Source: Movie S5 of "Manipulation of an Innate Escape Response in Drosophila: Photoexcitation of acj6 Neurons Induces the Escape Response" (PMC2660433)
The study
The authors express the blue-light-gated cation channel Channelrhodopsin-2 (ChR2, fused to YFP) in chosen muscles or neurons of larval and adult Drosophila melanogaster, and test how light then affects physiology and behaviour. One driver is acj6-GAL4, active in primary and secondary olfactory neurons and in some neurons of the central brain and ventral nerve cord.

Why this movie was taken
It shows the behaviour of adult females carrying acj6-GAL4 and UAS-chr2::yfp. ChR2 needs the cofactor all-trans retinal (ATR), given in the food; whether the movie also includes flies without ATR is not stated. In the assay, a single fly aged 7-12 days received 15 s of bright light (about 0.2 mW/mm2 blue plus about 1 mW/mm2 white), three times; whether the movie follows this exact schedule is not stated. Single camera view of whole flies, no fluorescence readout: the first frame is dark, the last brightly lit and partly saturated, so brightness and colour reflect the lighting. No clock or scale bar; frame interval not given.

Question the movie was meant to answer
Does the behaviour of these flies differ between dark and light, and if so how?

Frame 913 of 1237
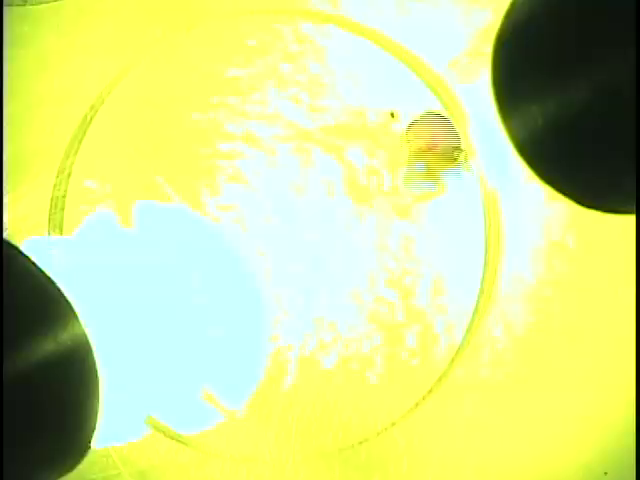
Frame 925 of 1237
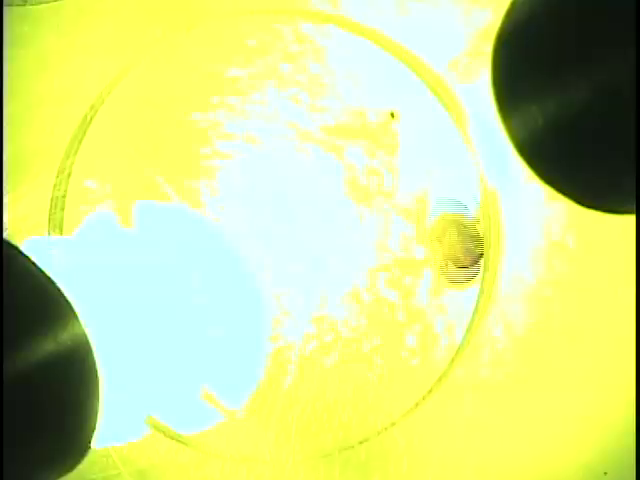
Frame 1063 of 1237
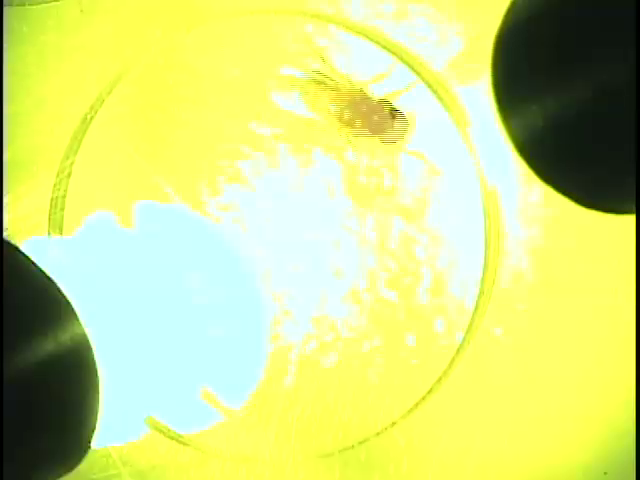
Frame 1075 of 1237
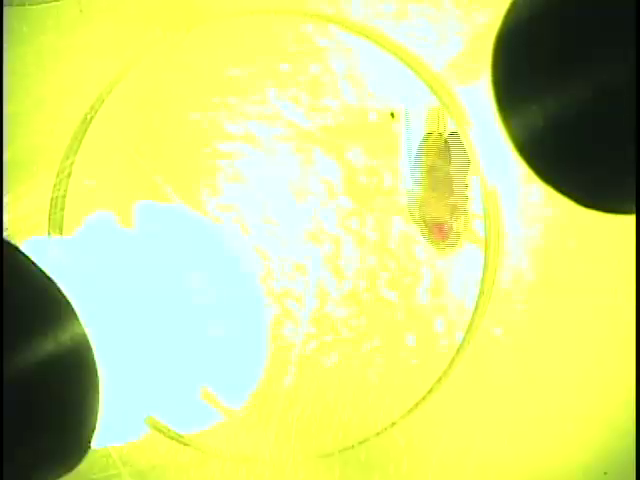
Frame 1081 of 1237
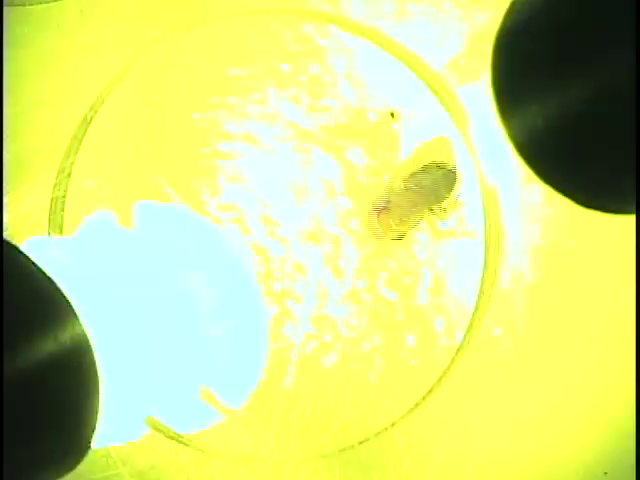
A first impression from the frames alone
Sudden jump-like displacements recur during constant light, separated by walking and near-complete stops. Seen: the retinal-fed fly moved about one to two and a half body lengths within three frames at around 862, 910-913, 1009, 1051, 1084, 1111 and 1165-1168. Several of these started or ended almost at rest. The control in light never exceeded about half a body length in three frames. Inference: steady ChR2 depolarization of acj6 neurons may drive an escape pathway that fires and resets, rather than raising walking speed uniformly. One fly per condition and unresolved take-offs keep the cause open.

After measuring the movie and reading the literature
Retinal-fed fly jumps repeatedly in steady light
One fruit fly with light-sensitive acj6 neurons made at least five jump-sized moves during one bright-light clip, with walking and pauses in between, which is the repeated jumping the paper already reports and counts.

Limits first. This is one fly per condition, at unknown frame rate, with take-offs unresolved and probable cuts at both light onsets. Latency, muscle or giant-fibre involvement, and repetition in other acj6 flies cannot be tested here.

Within those limits the observation holds. In light the retinal-fed fly made 12 steps above 110 px, about one body, in 10 events; 6 of 143 steps, in 5 events, exceeded 160 px, and the largest crossed about three bodies. The fly without retinal made none above 75 px in 106 steps, and the retinal fly none in 34 dark steps. All seven events in the list were found, checked by eye. They are not equally secure. Only 862 and 1009 go from slow to slow; 910-913 and 1165-1168 merely end nearly at rest; 1111, and the unlisted 886 and 988, sit within fast movement and may be running or flight.

The lamp edge did not move at the events, and interlaced fields of three event frames show the fly in two places, as a fast animal would. A cut at any one event is not wholly excluded.

The cause is shown by the paper, not by this clip. The authors write of 'repetitive jumping and flight (see Movie S5)'. Fig. 5A counts about 4.7 jumps over three 15 s lights, against about 0.2-1 in flies missing retinal, driver or ChR2, scored blindly. The retinal-without-ChR2 control the reader wanted is therefore already there, and those flies seldom jump.

The reader's extra idea, a pathway that fires and resets rather than raising walking speed, is not established. Randomly placed events give p=0.07 for the regularity of the six clearest, 0.12 for the five largest, and 0.008 for the minimum gap among all ten; counting 910 and 913 separately removes the effect. The hint depends on event definition, and a fly must land and right itself before jumping again. Walking also differed: without the largest steps, the retinal fly's median was 23 against 11 px, and it was still in 17% against 40% of steps. So the either/or is contradicted, with the caveat that the clips differ in brightness and framing.

Elsewhere, brief activation of LC6 and other visual neurons evokes escape-like take-off. The cha-GAL4 movie has three clear large moves with retinal and none without, but is a seizure assay, and two further flagged steps there were a turn and a lighting change. The finding is real, already published with this movie, and of low further interest. Jump spacing alone appears unreported, and this clip cannot supply it.

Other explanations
1. Fast running or flight already under way. For: 886, 988, 1111 have fast steps on both sides. Against: 862 and 1009 go slow to slow over 1.6 and 3.1 bodies. About 50% for the 5 smaller events, about 5% for the largest.
2. Edit cuts. For: likely cuts at both light onsets. Against: static scene registered at all events, interfield displacement. About 5% for the set, higher for any single event; blending at a cut could also make ghosts.
3. Brighter light, heat or retinal alone. For: brighter retinal clip. Against: ATR-fed flies lacking driver or ChR2 seldom jump (Fig. 5A), although the ATR plus UAS-only group reaches about 1. About 5%.
4. Falls or surface changes (lid, wall, floor). For: focus and posture change often. Against: does not explain ATR dependence. May contribute to some events, about 20%.

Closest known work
PMC2660433 (source, opened): same movie, same repeated jumps, counted with controls; no intervals or reset model. PMC5293491 (opened, passages): activating LC4, LC6, LC15, LPLC1 or LPLC2 with CsChrimson gives penetrant jumping, LC6 take-offs resembling looming escape; same opsin-driven jump, but other neurons and 50 ms or 1 s light, and I found no jump trains there. PMC12115834 (opened, search words not found): giant-fibre silencing under predation. PMC2409173 (abstract only): olfactory jump reflex wanes with repeated stimuli; a contrast. What is left as new: only the spacing of jumps within one steady light, which this clip cannot establish.

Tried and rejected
Cut or camera shift as cause of the events: no scene shift. Onset latency: unreadable because of likely cuts. Interval spacing: five event definitions tried, results disagree. No-retinal dark track: failed, discarded. S4 as a repeat: different assay, and 2 of 5 flagged steps are a turn or a lighting change. Tracker caveat: saturation and the halo pull some positions (for example 865-874), so small steps there are unreliable.

